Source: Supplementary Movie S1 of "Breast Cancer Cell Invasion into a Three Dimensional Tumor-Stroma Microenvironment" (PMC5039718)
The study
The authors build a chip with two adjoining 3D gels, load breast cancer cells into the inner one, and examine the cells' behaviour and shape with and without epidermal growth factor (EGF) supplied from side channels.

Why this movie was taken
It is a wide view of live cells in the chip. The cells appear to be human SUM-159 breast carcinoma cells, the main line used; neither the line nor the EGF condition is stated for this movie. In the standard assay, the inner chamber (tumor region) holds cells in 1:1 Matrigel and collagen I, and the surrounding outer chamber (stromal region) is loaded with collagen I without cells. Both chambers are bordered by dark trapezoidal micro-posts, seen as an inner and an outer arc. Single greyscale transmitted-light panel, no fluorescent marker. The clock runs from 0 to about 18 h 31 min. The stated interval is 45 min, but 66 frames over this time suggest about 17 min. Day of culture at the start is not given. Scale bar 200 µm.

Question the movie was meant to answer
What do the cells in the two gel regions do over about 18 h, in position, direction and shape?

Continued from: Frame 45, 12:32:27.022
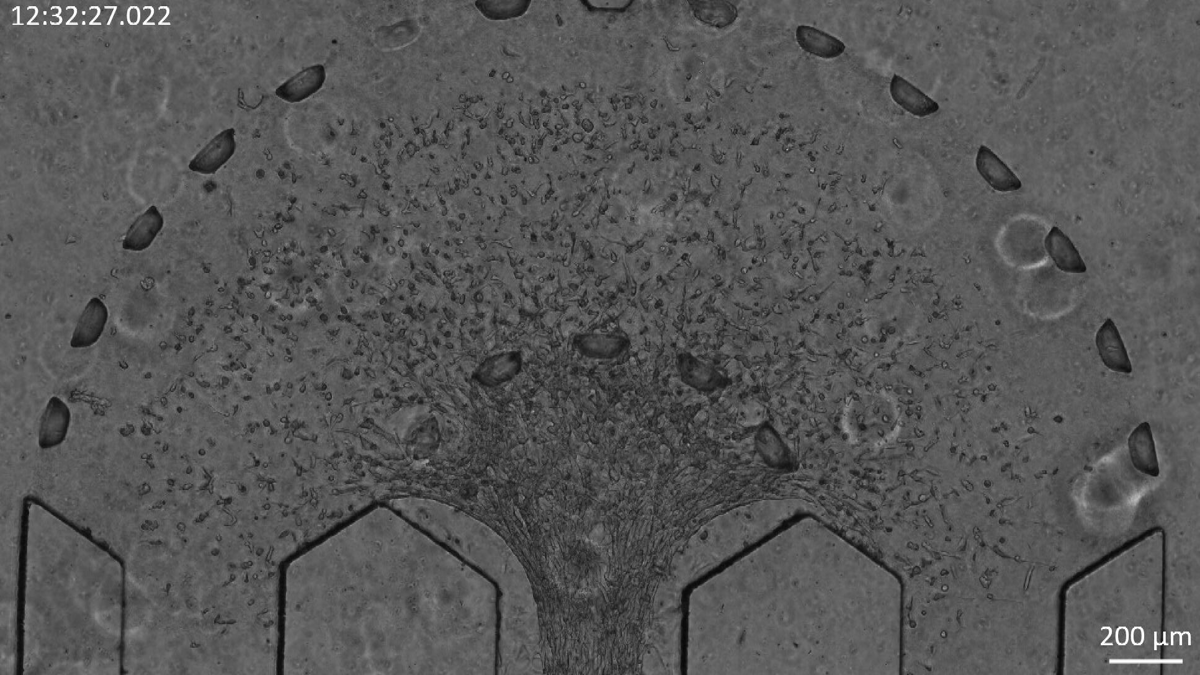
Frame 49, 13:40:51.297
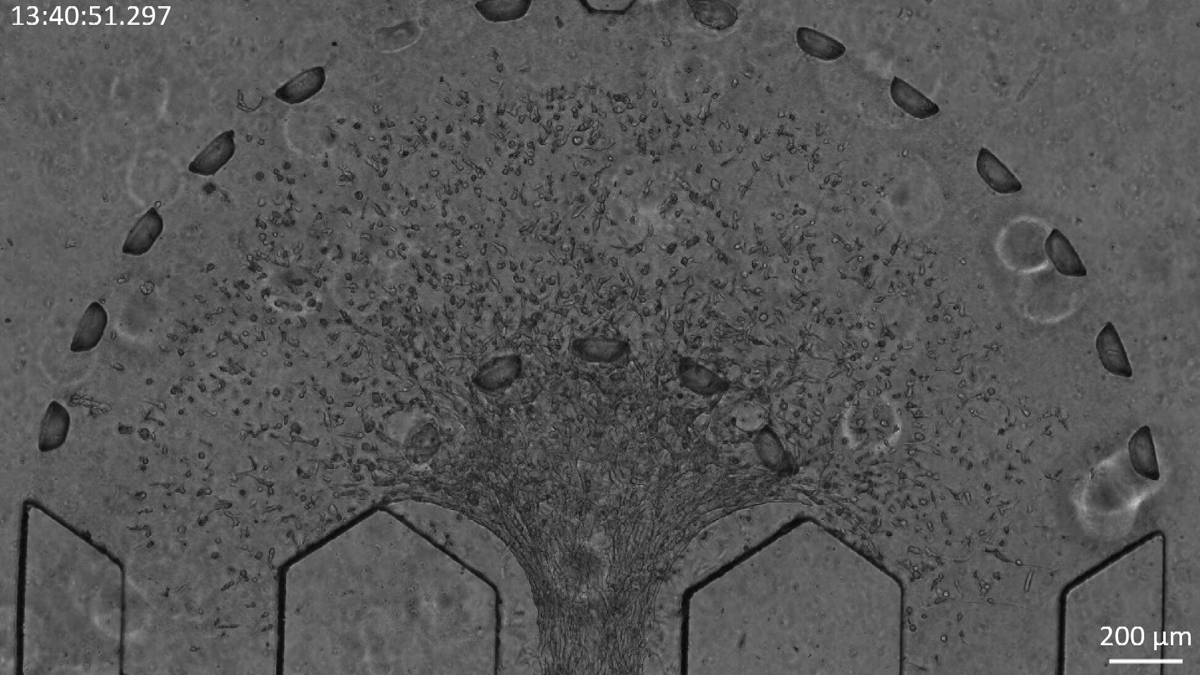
The clear patch between the right inner posts keeps widening, to about 60 µm over these 68 minutes, as the packed tumor cells beside it draw back. A dark clump of cells collects at its outer rim, next to the tip of the upper of the two posts. This fits a contracting sheet coming away from its anchors, with cells gathering on the strands that still hold, though the cause is not reported by any marker.

The stromal cells meanwhile go on turning over their shapes, and the margin moves about 12 µm farther out once the shared drift of the posts is allowed for. Slender outlines beyond the top inner posts bend, shorten or regroup, which fits short-lived actin protrusions probing collagen, with only some gripping firmly enough for actomyosin to pull the body forward. Orientation there is still largely mixed, so any guidance is weak or local.

Apart from the clear patch, the tumor region stays densely packed. Dispersal is therefore not emptying it on this timescale: either few cells leave, or division and supply from the neck replace them.

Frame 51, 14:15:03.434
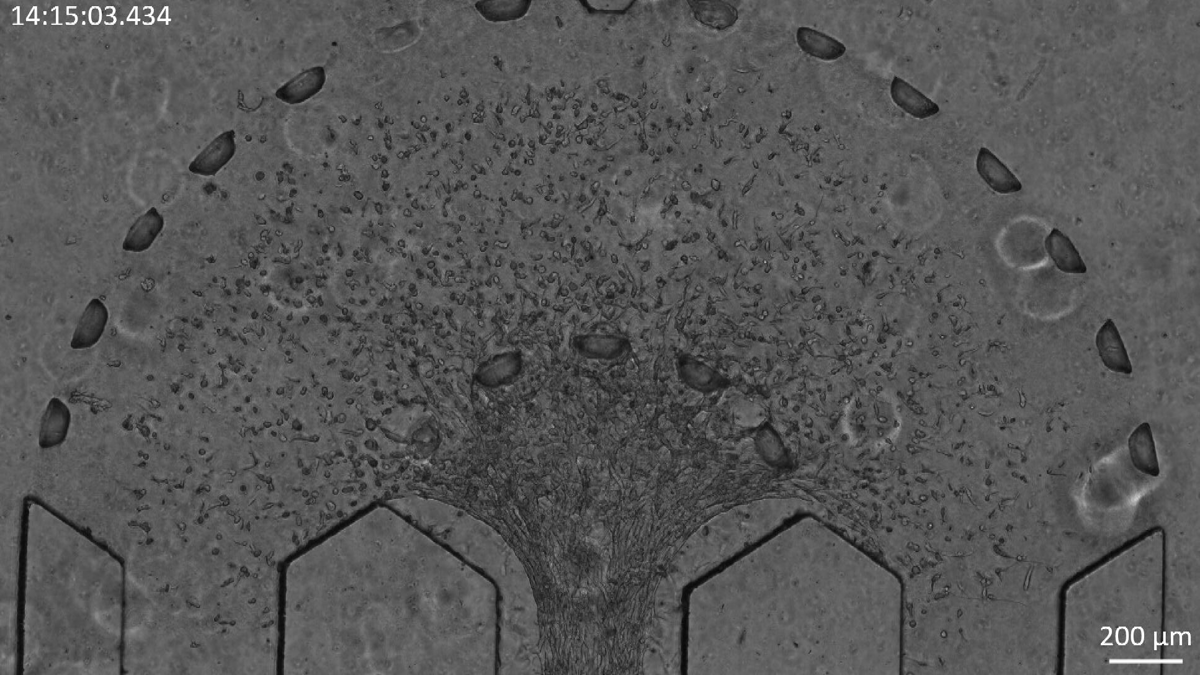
The stromal carcinoma cells make no resolvable net advance over these 34 minutes: posts and cells drift together by about 10 µm, and the margin keeps its distance from the outer arc to within about 5 µm. At the roughly 8 µm per hour seen earlier, true migration would be no larger than that.

Local remodelling continues near the gap between the top and right inner posts, where several slender cells again lie outward, in line with the opening, although the tendency is weak. Collagen stretched between the posts by cell traction is my best guess, making any guidance local to the gap rather than general.

The clear patch between the right inner posts holds its size, with dark cells still clumped along its outer rim, so the opening is lasting and not a passing focus effect. Behind the top posts, the packed cells keep their disordered mesh, while the neck retains its parallel tracks. Any further inward creep of its edges is too small to see in this time.

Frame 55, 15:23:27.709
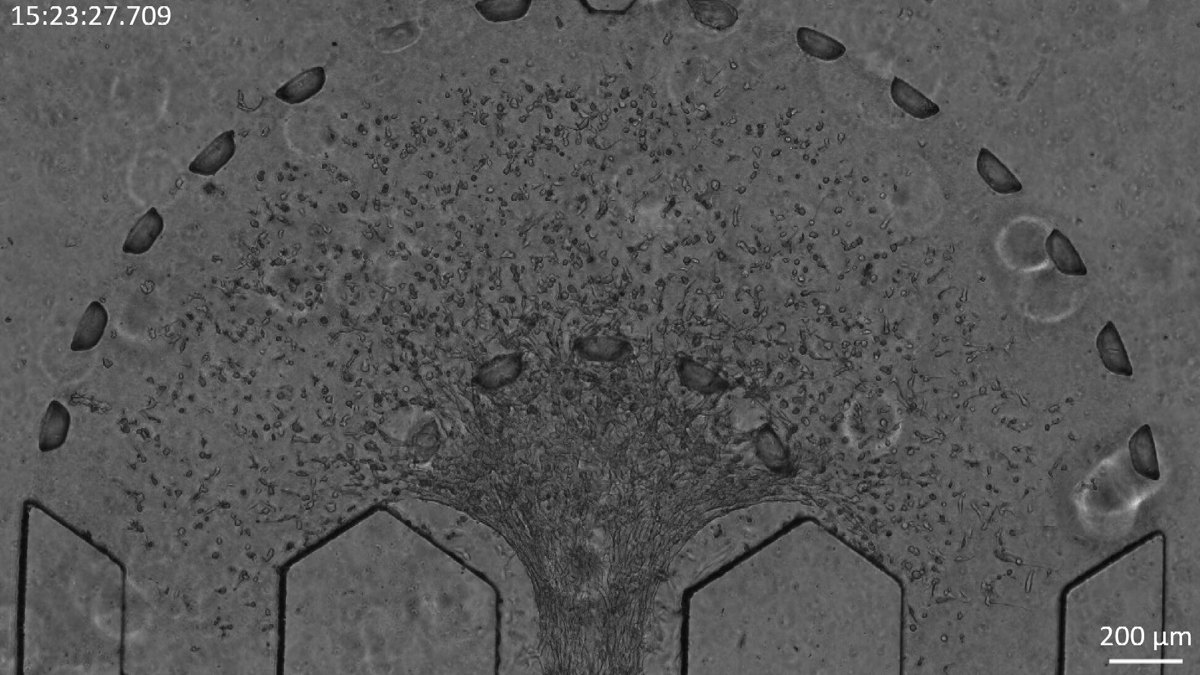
The stromal carcinoma cells keep spreading slowly while the packed tissue behind them keeps drawing in. Over these 68 minutes the margin advances by about 14 µm relative to the outer posts, on all sides, close to the earlier average once measurement error is allowed for. The spread is therefore steady and slow, carried by cells that move while neighbours stay put.

Just beyond the top inner posts, slender cells remain but point in mixed directions as their outlines change, so the weak outward tendency seen there does not last. In the left gaps, long cells still lie along the way out, which favours a durable local cue there, probably strained collagen along which actin protrusions keep re-forming. Farther out, compact and spindle cells remain mixed.

The packed cells' tracks still curve along both neck edges and out past the lower inner posts. Both edges have moved another few micrometres from the walls, and the clear patch between the right posts has grown slightly, which fits continuing slow contraction.

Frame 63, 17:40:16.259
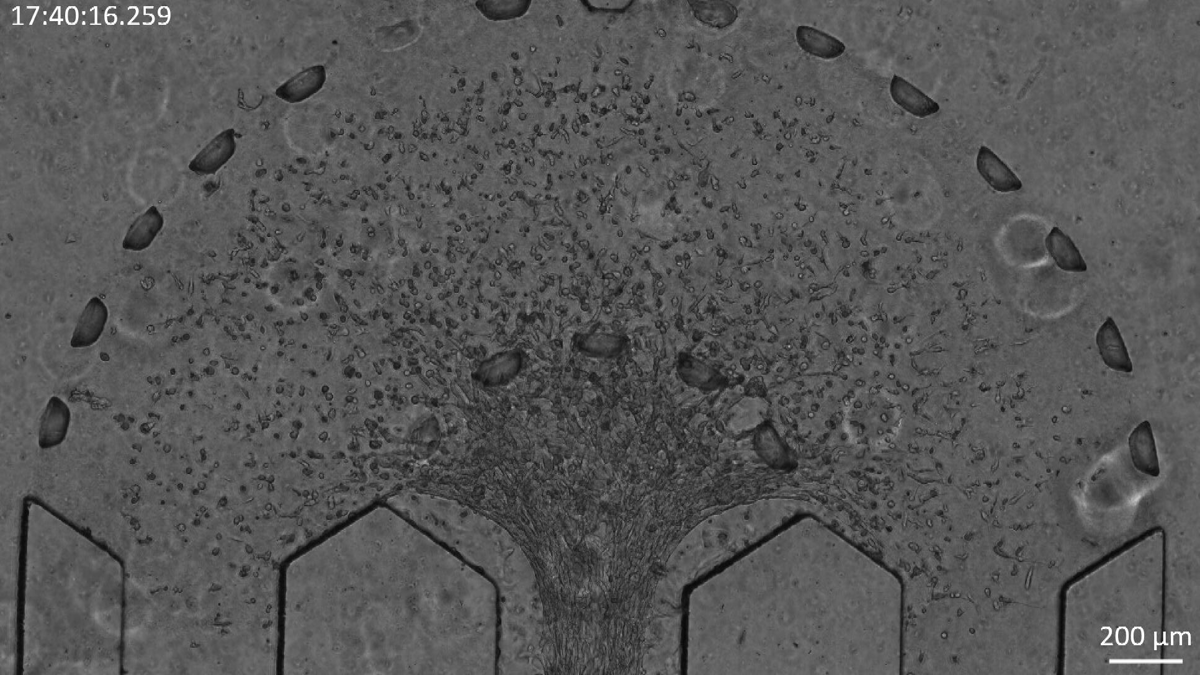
The stromal carcinoma cells continue dispersing one by one. Over these 2 h 17 min the margin moves about 20-30 µm farther out on every side while the nearby outer posts stay almost still. That is roughly 10 µm per hour, little different from before, so the population spreads steadily even if single cells move in episodes. One cell at the upper margin can be followed outward at about this pace for several hours.

Just beyond the top inner posts, slender and compact cells still mix, with fewer slender ones than a few hours ago. Beside the right-hand posts a compact knot of cells now sits on the outer rim of the clear patch, with thin strands running from it into the stroma, as cells and matrix bundled by traction would look.

Behind the posts the packed cells converge on the middle of the tumor region, the clear patch widens to nearly 80 µm, and the neck edges retreat by a further 7-8 µm. Contraction of the packed tissue and outward migration of single cells therefore proceed together.

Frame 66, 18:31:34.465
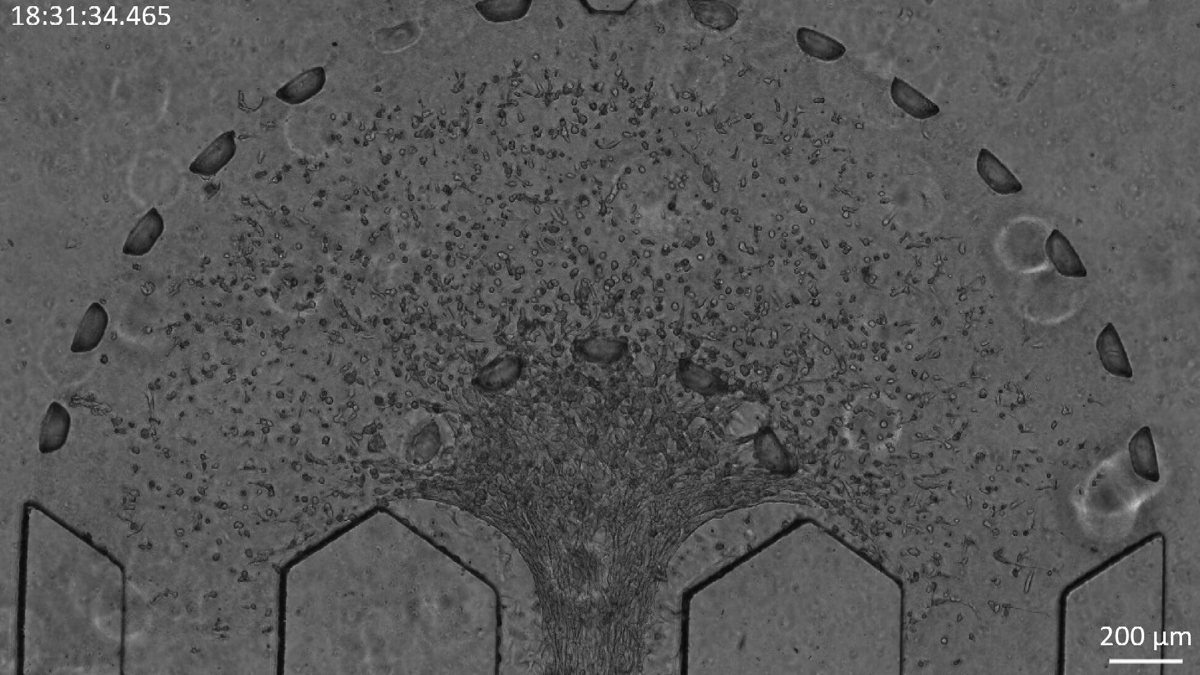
The stromal carcinoma cells end the movie still spreading slowly: over these 51 minutes the margin lies about 10 µm farther out relative to the posts, near the limit of what can be separated from drift. Just beyond the top inner posts, many cells look compact and ring-like, beside a few that stay slender. The share of slender cells there has fallen from about half at 5-6 h to under four in ten, as at the start. The decline was gradual while the posts stayed similarly sharp, so some cells have probably withdrawn protrusions, although focus may contribute to the ring-like look.

Across the 18 hours, the stromal population widened steadily at about 8 µm per hour, carried by cells that moved outward past neighbours that hardly moved. Cell direction is most ordered in the neck and along its outward tracks, and mixed farther out, which fits local contact guidance by collagen, though a shared outward cue is not excluded. The packed region did not empty, but it contracted: its neck edges drew about 45 µm from the left wall and 35 µm from the right, and a lasting clear patch opened between the right posts. Without fiber or EGF readouts, the source of guidance remains a guess.

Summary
Breast carcinoma cells occupy a 3D matrix as an aligned, crowded neck, a packed tumor region, and scattered stromal cells. They probably move by extending actin protrusions, gripping collagen through integrins and pulling with actomyosin; none of these is labelled. At 0 h hundreds of cells already lie beyond the inner posts, many of them compact. Near the posts the share of slender cells rises from under four in ten to about half by 5-6 h, then falls back gradually by 18 h 31 min. Measured against the outer posts, the stromal margin moves outward steadily, by about 140 µm on average or 8 µm per hour, ranging from about 80-100 µm on the left to nearly 200 µm on the upper right. The spread is sparse, without a cohesive front. Meanwhile the packed tissue contracts: its neck edges retreat about 45 µm from the left wall and 35 µm from the right, and from about 10-12 h a clear patch opens between the right inner posts, reaching nearly 80 µm. The packed region does not empty.

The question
Largely answered. Position: the stromal population expands outward on all sides, while tumor-region cells stay packed and are drawn slowly inward. Direction: of stromal cells that could be followed for over two and a half hours, most hardly moved; about 9% went more than 30 µm outward and under 1% as far inward. The tracking is imperfect and favours slow cells. The outward bias is strongest near the margin and absent beside the inner posts. Long cells lie along the neck and along the ways out at the left, but in mixed directions elsewhere. Shape: stromal cells mix compact and spindle forms, with most spindles near the posts at about 5-10 h, while two thirds of margin cells stay compact throughout. The movie cannot show what EGF does, because its condition is unstated and there is no comparison.

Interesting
1. The neck's curved edges slide away from the walls for the whole movie, the cells along them stay aligned, and a hole opens at one anchor. Cell tension shortening the tissue would do this; passive gel shrinkage or local cell loss could contribute. Confidence: movement high, cause moderate. Test: image collagen by reflection, cut the edge with a laser, or inhibit myosin with blebbistatin.

2. Most cells at the advancing margin stay compact. They may migrate in a rounded mode, as MDA-MB-231 breast cancer cells with blunt or amoeboid shapes do in collagen (PMC6853323), or elongate only briefly. Carriage by the gel is less likely, because neighbours often stay still. Confidence: high for shape, low for mechanism. Test: track labelled cells alongside beads in the gel, with protease or ROCK inhibitors.

3. The outer stroma fills while neither the inner stroma nor the tumor region thins. About a fifth more stromal cells are detected at the end than at the start, so division or supply from the tumor region probably adds cells, though a change in which depths are in focus could add some. Confidence: moderate for the rise, low for its source. Test: photoconvert tumor-region cells, count those crossing the posts, and add a division reporter.

